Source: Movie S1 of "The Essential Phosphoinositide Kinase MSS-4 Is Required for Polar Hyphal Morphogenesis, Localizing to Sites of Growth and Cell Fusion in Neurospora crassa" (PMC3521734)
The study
The authors examine the single predicted phosphatidylinositol 4-phosphate 5-kinase of N. crassa, MSS-4, which is expected to make the membrane lipid PtdIns(4,5)P2. They use mutants, enzyme assays and fluorescent fusion proteins to ask what it does in hyphal growth.

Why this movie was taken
To follow the kinase in living hyphae during septum formation (septa are the cross-walls, with associated plasma membrane, that partition hyphae). The hyphae express MSS-4 tagged with GFP; the caption does not state which construct, probably the full-length one. Three panels show the same field: left, GFP-MSS-4 (green); middle, FM4-64, a dye staining the plasma membrane (red); right, merged. 30 frames. The caption gives 45 s intervals, but the printed clock runs from 00:00:00 to 00:24:10 (read as h:min:s), about 50 s per frame. Scale bar 10 µm.

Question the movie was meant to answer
Where is GFP-MSS-4 in the hypha, and does its distribution change over time relative to the membrane stain?

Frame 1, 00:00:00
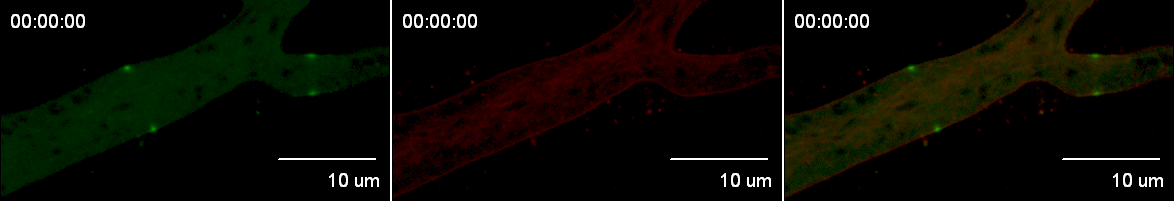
A Neurospora hypha is a tube of shared cytoplasm enclosed by plasma membrane and wall, and it is partitioned by septa that usually keep a central pore. In filamentous fungi, a septum generally begins as a cortical actomyosin ring, set up by Rho GTPases, a formin, septins and anillin. The ring constricts while the membrane folds inward and vesicles deliver wall-synthesising enzymes behind it. MSS-4 is expected to convert PtdIns4P to PtdIns(4,5)P2, a lipid that in other cells anchors septins and anillin, regulates actin and supports exocytosis. The movie tests whether the kinase marks these sites, and whether it arrives before, with or after the new membrane.

Two sites already appear committed, one in the main hypha and one in its side branch. At each, GFP-MSS-4 is concentrated in two cortical spots facing each other across the tube, probably one optical section through a ring. The remaining kinase is diffuse in the cytoplasm and excluded from dark patches, probably nuclei, vacuoles or other organelles. FM4-64 outlines the lateral plasma membrane and faintly stains internal membranes, but shows no clear ingrowth at either site. MSS-4 has therefore accumulated before a cross-membrane is detectable, although a very shallow fold could escape this dim staining.

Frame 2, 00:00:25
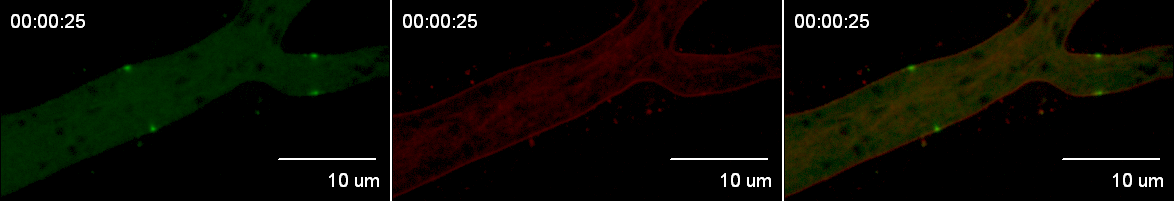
Both MSS-4 sites are still being assembled at the cortex, before any ingrowth, and the branch site is moving. The paired GFP spots brighten, by roughly a fifth in the main hypha and about half in the branch, more than the cytoplasm does, so kinase is probably still being recruited. The main pair keeps its place and its full-width separation. The branch pair slides together 0.2–0.3 µm along the wall, away from the main hypha, while the wall itself does not shift. The kinase is therefore tethered to something that can travel along the cortex as a unit, probably an immature ring. In other Neurospora hyphae a proto-ring condenses and migrates forward before it constricts (PMC4011870); the ring itself is unlabelled here.

Dark organelle-sized patches change position over the same interval, as expected in shared, moving cytoplasm. FM4-64 outlines the lateral membrane a little more sharply, probably from staining or focus, but shows no fold at either site, so constriction has not visibly begun.

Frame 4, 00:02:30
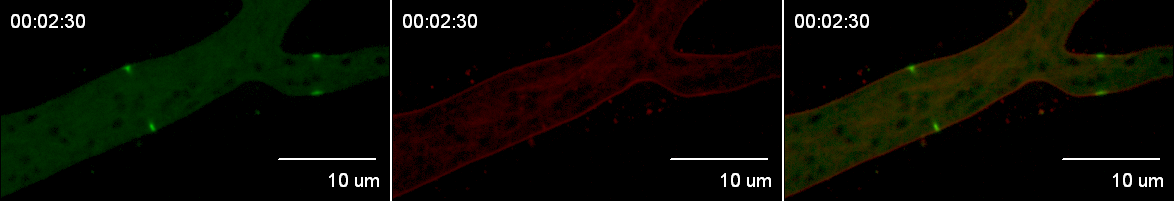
The septum in the main hypha appears to have started growing inward, and MSS-4 is going with it. At one wall the kinase changes from a cortical dot to a slightly elongated spot by 00:00:50, then to a short bar, roughly 1 µm long, pointing across the tube by 00:02:30. The opposite spot gains a fainter inward tail. FM4-64 now shows a tiny inward nub of plasma membrane at the bar's base, barely above the noise and already hinted at by 00:00:50. This fits a ring beginning to constrict and fold the membrane, with MSS-4 on or just beneath that fold. PtdIns(4,5)P2 made there could help hold ring proteins to the membrane or support vesicle fusion, but neither lipid nor ring is labelled.

The branch pair stays flat against the cortex without a visible fold and is still sliding, a further 0.2 µm along a stationary wall in the same direction as before. The branch ring is therefore probably still settling into position while the main one constricts. Each septum probably advances on its own local schedule within the shared cytoplasm.

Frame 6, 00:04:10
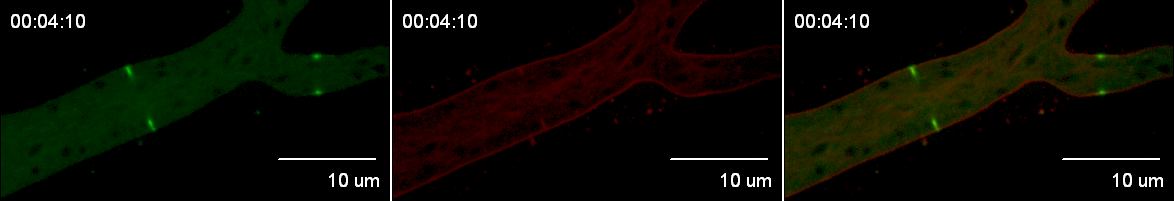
The septum in the main hypha is now growing in from both walls, which supports the earlier, tentative sign of ingrowth. FM4-64 shows the membrane nub at the first wall lengthening steadily to about 1 µm. A shorter fold appears at the opposite wall by 00:03:20 and persists. In this optical section the two sides probably belong to one annular fold, with one side leading. A wide channel of cytoplasm remains open between them.

MSS-4 extends inward with the membrane, and its paired spots are now clear bars overlapping the folds. A protein confined to the constricting ring should stay a dot at the inner edge, so the bars suggest the kinase also occupies the new septal membrane. PtdIns(4,5)P2 made there could support vesicle fusion behind the ring. The brighter GFP makes it unsafe to say that MSS-4 leads the membrane.

The branch spots stop sliding along the wall, about 0.5–0.6 µm from where they began, and become slightly more compact, as if a cortical band has reached its site and is tightening into a ring. FM4-64 still shows no clear fold there.

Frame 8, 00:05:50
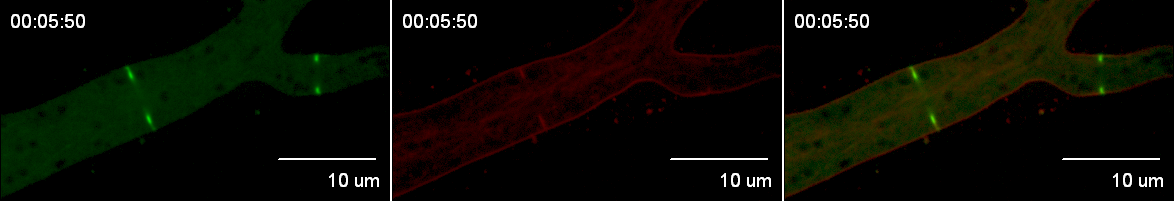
The septum in the main hypha keeps growing inward, and MSS-4 is moving with its advancing edge. Both FM4-64-stained folds lengthen, and the lagging one sharpens into a distinct fold nearing 1 µm. The brightest kinase signals on the two sides draw roughly 0.8 µm closer together over 100 s, with fainter GFP trailing back to the wall. MSS-4 therefore seems enriched near the inner rim while some remains on new septal membrane, refining the earlier picture of simple bars. It may be tethered to the constricting ring, or bind where vesicle fusion is adding membrane.

A faint GFP line now spans the gap, but FM4-64 shows no membrane there. It is probably out-of-focus signal from the rest of the shrinking ring, so the channel is still open.

In the branch, the MSS-4 spots shift slightly inward and elongate by 00:05:50, suggesting that constriction is starting there too, although no fold is yet resolved.

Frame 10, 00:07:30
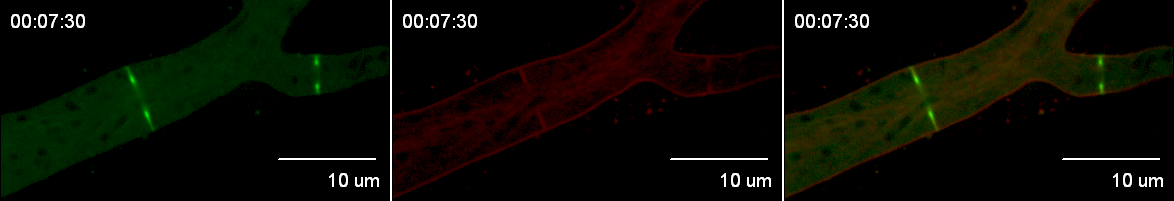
Both septa are now constricting, with MSS-4 travelling inward alongside the membrane. In the main hypha, the brightest kinase signals draw about 1 µm closer over 100 s, similar to the previous interval, so closure looks roughly steady. Both FM4-64 folds lengthen to around 2 µm, and fainter GFP still trails back to the wall. This supports enrichment near the advancing rim, with a smaller pool on completed membrane.

The branch now confirms the suspected start of ingrowth: its MSS-4 spots move inward and elongate, and short FM4-64 folds, only hinted at by 00:06:40, are visible by 00:07:30. Its membrane fold appears several minutes after the main one, but the sequence is the same: cortical MSS-4 first, then a detectable fold.

Faint GFP spans both gaps without matching FM4-64, consistent with out-of-focus ring signal over open channels. PtdIns(4,5)P2 made at these rims could support both ring anchoring and vesicle fusion; the movie cannot separate these roles.

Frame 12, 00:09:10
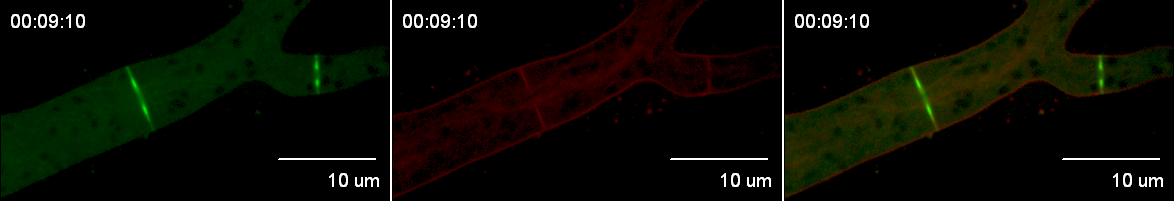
Both septa keep closing, and MSS-4 keeps pace with their inner edges. In the main hypha, the brightest kinase signals draw about 1.1 µm closer, leaving roughly 2.8 µm between them, slightly faster than before. The branch peaks approach by about 0.9 µm, leaving about 1.6 µm, so the later, narrower septum is catching up. A shrinking ring probably concentrates the kinase at each rim, while the GFP tails reaching the wall show that some remains along the finished fold.

GFP now bridges the main gap more strongly, yet the FM4-64 folds still end short of each other. Out-of-focus rim signal would strengthen as the ring narrows, so this is not evidence of a sealed septum. In the branch the membrane stain reaches far in from both walls but still dips between the two kinase peaks, so an opening probably remains there too.

Internal FM4-64 staining extends through the main gap and organelle-sized patches keep rearranging, consistent with cytoplasm still shared across the septum.

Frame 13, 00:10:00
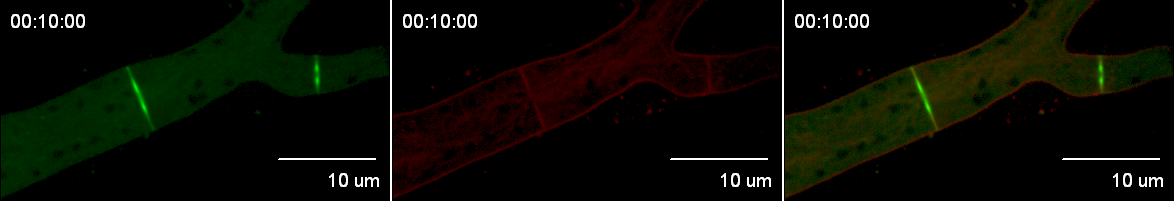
Both septa are close to finishing ingrowth, and MSS-4 is converging on the centre of each tube while still marking two sides of a closing ring. In the main hypha the kinase peaks draw from about 2.8 to 2.1 µm apart in 50 s, somewhat faster than the roughly 0.5 µm per 50 s just before. The GFP between them strengthens so much that the pair looks like one bright stretch, but a shallow dip still separates them. Out-of-focus arcs from a small ring would fill the gap in this way. The FM4-64 folds almost meet as a cross-membrane that fades in the middle, between the peaks.

The branch shows the same arrangement, with two kinase peaks now about 1.2 µm apart and membrane stain weakest between them. It started later but has nearly caught up because it has a narrower tube to cross.

MSS-4 is thus concentrated at the converging rims, as expected if it travels with the constricting ring, with fainter GFP still reaching the walls. Neurospora septa usually keep a central pore, so approach of the rims does not show that either septum will seal.

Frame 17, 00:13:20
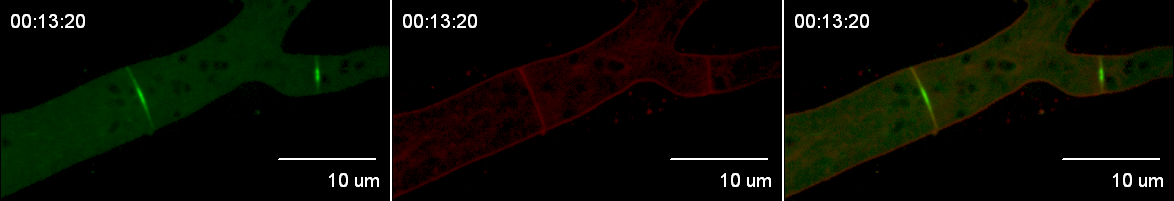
Both septa have reached full span, and MSS-4 is now contracting into a central zone. The main FM4-64 folds join into a continuous cross-membrane by 00:10:50, which then stains somewhat more strongly in the middle. The two main kinase peaks merge by 00:11:40, and the bright stretch shortens from about 3 to 1.7 µm by 00:13:20 while the arms toward the walls fade. The diffuse cytoplasmic GFP does not dim, so bleaching is an unlikely cause; the kinase is probably leaving finished septal membrane while staying, or being retained, near the centre.

The branch ends differently. Its two kinase peaks draw in to about 0.6 µm by 00:11:40 and then stop, leaving a paired signal with a shallow dip. That would fit the two sides of a small collar around a pore, although FM4-64 shows no gap there.

The main septum stays straight until 00:12:30 and by 00:13:20 bows slightly toward the branch, perhaps from a small pressure difference across a still thin partition. Faint, straight GFP streaks also appear in the cytoplasm at 00:12:30; they could be kinase on filaments or moving membranes. Organelles shift on both sides and none is seen crossing, so pore opening is unresolved.

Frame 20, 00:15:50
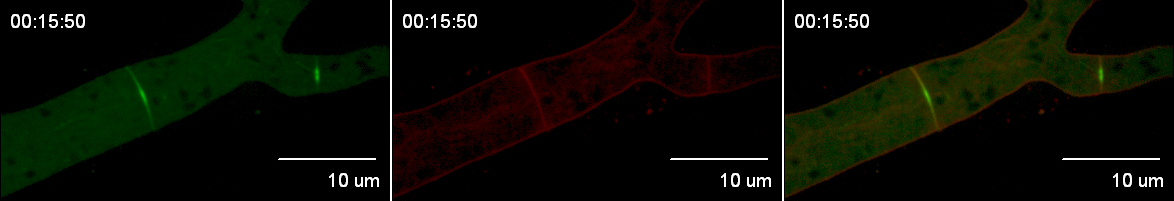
Ingrowth is over at both septa, and the system has moved from building cross-membrane to losing part of its septal MSS-4. FM4-64 keeps a continuous line across each tube. In the main hypha the central kinase signal falls by about a quarter over 150 s and the tails stay faint. The branch signal falls by nearly a fifth and keeps its two close peaks. The diffuse cytoplasmic GFP is unchanged, so this is more likely net release than bleaching, perhaps because less kinase is held once constriction and bulk membrane delivery end. What remains is still centred, which fits retention around a presumed pore. In other Neurospora work the anillin-like BUD-4 also stays on the inner septum while actin, myosin and formin leave (PMC4011870).

The main septum bows further toward the branch, from under 0.2 to about 0.3 µm at its middle, so the partition is still yielding. At 00:15:50 a thin GFP streak about 2 µm long runs up to the middle of the branch septum. It could be kinase on a filament or a drawn-out membrane that meets the septum, but a single frame gives no direction of travel. Organelle-sized patches keep rearranging, and none can be followed through a septum.

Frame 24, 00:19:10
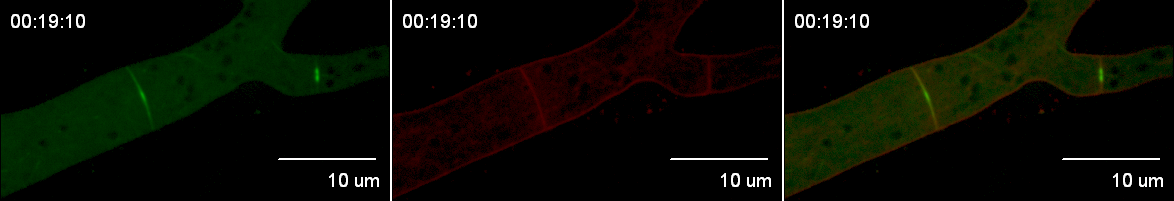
Both septa keep their finished architecture, but the main septum is still losing MSS-4 while the branch now holds steady. Over these 200 s, FM4-64 keeps a continuous cross-membrane in each tube. The main central GFP falls by a further fifth to a quarter, against an unchanged cytoplasmic signal, with no clear change in length; its arms are already faint. The branch keeps its brightness and its two close peaks. The two septa therefore release the kinase at different rates although they closed at nearly the same time. Because contractile-ring actin, myosin and formin leave Neurospora septa after closure, while BUD-4 and the polarity protein BUD-6 remain near the pore (PMC4011870, PMC3265482), the retained kinase is probably held by longer-lived proteins or lipids. None of these is labelled.

The main septum's bow stays at about 0.3 µm, consistent with a stiffening partition. A GFP streak again runs to the branch septum at 00:17:30, close to the line of the one seen at 00:15:50, which hints at a filament or track anchored there. Organelle-sized patches reshuffle on both sides, so the compartments remain active. The 50 s spacing is too coarse to follow a patch through a pore.

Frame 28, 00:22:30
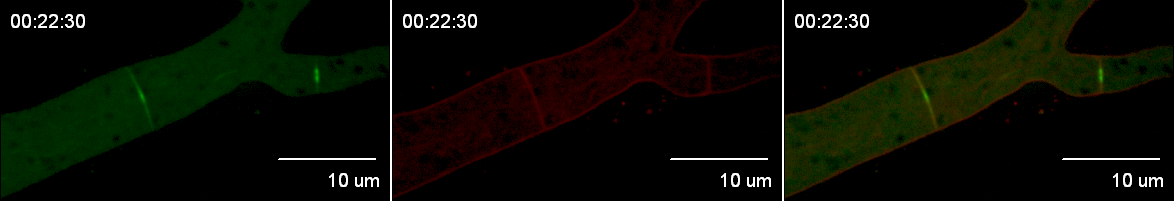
Neither septum changes visibly in structure, and both still hold MSS-4 at their centres more than 10 minutes after the membrane first spanned the tube. FM4-64 remains a continuous line across each hypha. The loss of kinase from the main septum has slowed: its central GFP drops by perhaps 5–15% over 200 s, the branch by about a tenth, and the cytoplasm by about 5%, so bleaching or focus could now account for much of it. This strengthens the case for a lasting central pool, although constant exchange with the diffuse cytoplasmic kinase would look the same. The main septum's nearly unchanged bow again suggests a partition that resists further bending.

Dark organelle-sized patches keep changing places on both sides, and some come close to the main septum, but none can be tracked through it. Faint, short GFP streaks continue to appear in the cytoplasm at different places from frame to frame. They could be kinase on moving membranes or filaments, including septins, which form short cytoplasmic fibres in Neurospora (PMC3653863), but nothing here identifies them or shows delivery to the septa.

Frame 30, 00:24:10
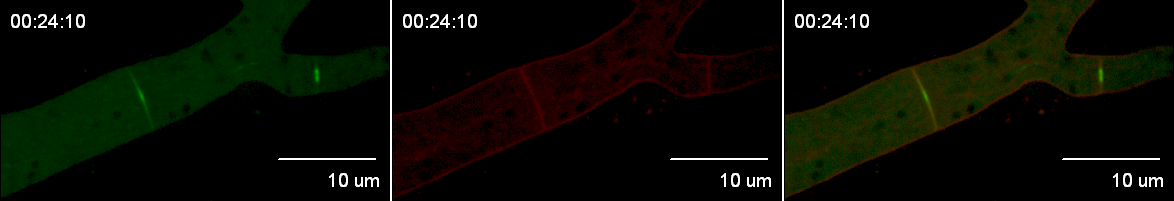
Neither septum changes further, and the movie ends with MSS-4 still held at the centre of two complete cross-membranes. Over 100 s the FM4-64 lines, the main septum's bow and both GFP peaks stay the same within frame-to-frame flicker. Organelle-sized patches keep moving on both sides, so this is a stable state in living cytoplasm, although pore opening remains unresolved.

The retained kinase has a similar extent in both septa, about 1.4 µm in the main hypha and 1.2 µm in the branch at half height, so it covers a smaller share of the wider septum. The main signal is a single peak at about half its brightness at closure; the branch keeps about two-thirds and still shows two peaks roughly 0.6 µm apart. Neurospora pores are usually taken to be well under 1 µm, so MSS-4 probably occupies a collar of septal membrane around any pore.

Overall, MSS-4 marks the cortex before a fold is detectable, moves inward with the membrane, then thins from the outer septum but persists centrally. That timing suits PtdIns(4,5)P2 production during ring anchoring and membrane delivery, but localisation alone shows neither activity nor necessity.

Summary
A Neurospora hypha partitions its shared cytoplasm by growing a ring of plasma membrane and wall inward, usually leaving a central pore. At 00:00:00, MSS-4 already marks paired cortical sites in the main hypha and branch, before FM4-64 shows a fold. The branch pair then slides 0.5–0.6 µm along a stationary wall and stops by about 00:03:20, before it constricts. The main fold is hinted at by 00:00:50, appears as a small nub by 00:02:30 and is clear on both sides by 00:04:10. The branch fold is visible by 00:07:30. MSS-4 moves inward with both folds, brightest near their rims, with a fainter pool behind. Both cross-membranes become continuous at about 00:10:50. The main kinase peaks merge by 00:11:40, while the branch peaks stop about 0.6 µm apart. MSS-4 then thins from the outer septum and slowly from the main centre, but persists centrally through 00:24:10. PtdIns(4,5)P2 made there could anchor ring proteins or support vesicle fusion. Neither the ring nor the lipid is labelled, and pore opening remains unresolved.

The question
GFP-MSS-4 is diffuse in the cytoplasm and concentrated at septation sites, and its distribution clearly changes. It sits at the cortex before a detectable fold (00:00:00), overlaps the ingrowing membrane (00:04:10), and peaks near the advancing rims (00:09:10). It becomes central once membrane spans the tube, then stays there (00:15:50, 00:24:10), while FM4-64 continues to stain the whole septum. The movie answers the localisation question clearly for these two septa. It answers relative timing only partly: in the branch MSS-4 is present at least 5 min before a fold, but FM4-64 is dim and could miss a shallow one, and MSS-4's arrival was not filmed. The printed clock is uneven only at the start; if all frames are 50 s apart, the second and third fall at 00:00:50 and 00:01:40. Activity and necessity are not addressed. The companion movie, not this one, shows MSS-4 at growing tips, as caps on fusing cells.

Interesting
1. The branch MSS-4 pair migrates along the cortex before constriction, and the main pair does not. Elsewhere in Neurospora an actomyosin proto-ring migrates before it constricts (PMC4011870), and in fission yeast low PtdIns(4,5)P2 lets rings slide (PMC11449445). Confidence is high for the movement, low for the cause. Labelled myosin with a PtdIns(4,5)P2 sensor would test it.

2. The main rims approach at about 0.6 µm/min and the branch rims at about 0.5 µm/min, although the branch is only a little over half as wide. The difference has the direction of earlier reports of faster constriction in larger rings, but is small. Confidence is low with two septa. Many septa across hyphal widths would test it.

3. MSS-4 leaves the outer septum but keeps a central zone 1.2–1.4 µm long; the main zone loses about half its brightness and the branch about a third, while cytoplasmic GFP stays steady. Persistent BUD-4 and BUD-6 near Neurospora pores (PMC4011870, PMC3265482) are possible partners. Confidence is high for persistence, low for function. FRAP and co-labelling would distinguish stable binding from exchange.

4. The main septum is straight at closure, bows about 0.3 µm toward the branch between 00:13:20 and 00:15:50, then holds. A small pressure difference may have bent a thin partition before its wall stiffened. Confidence is high for the bow, low for its cause. Wall staining with osmotic shifts would test this.

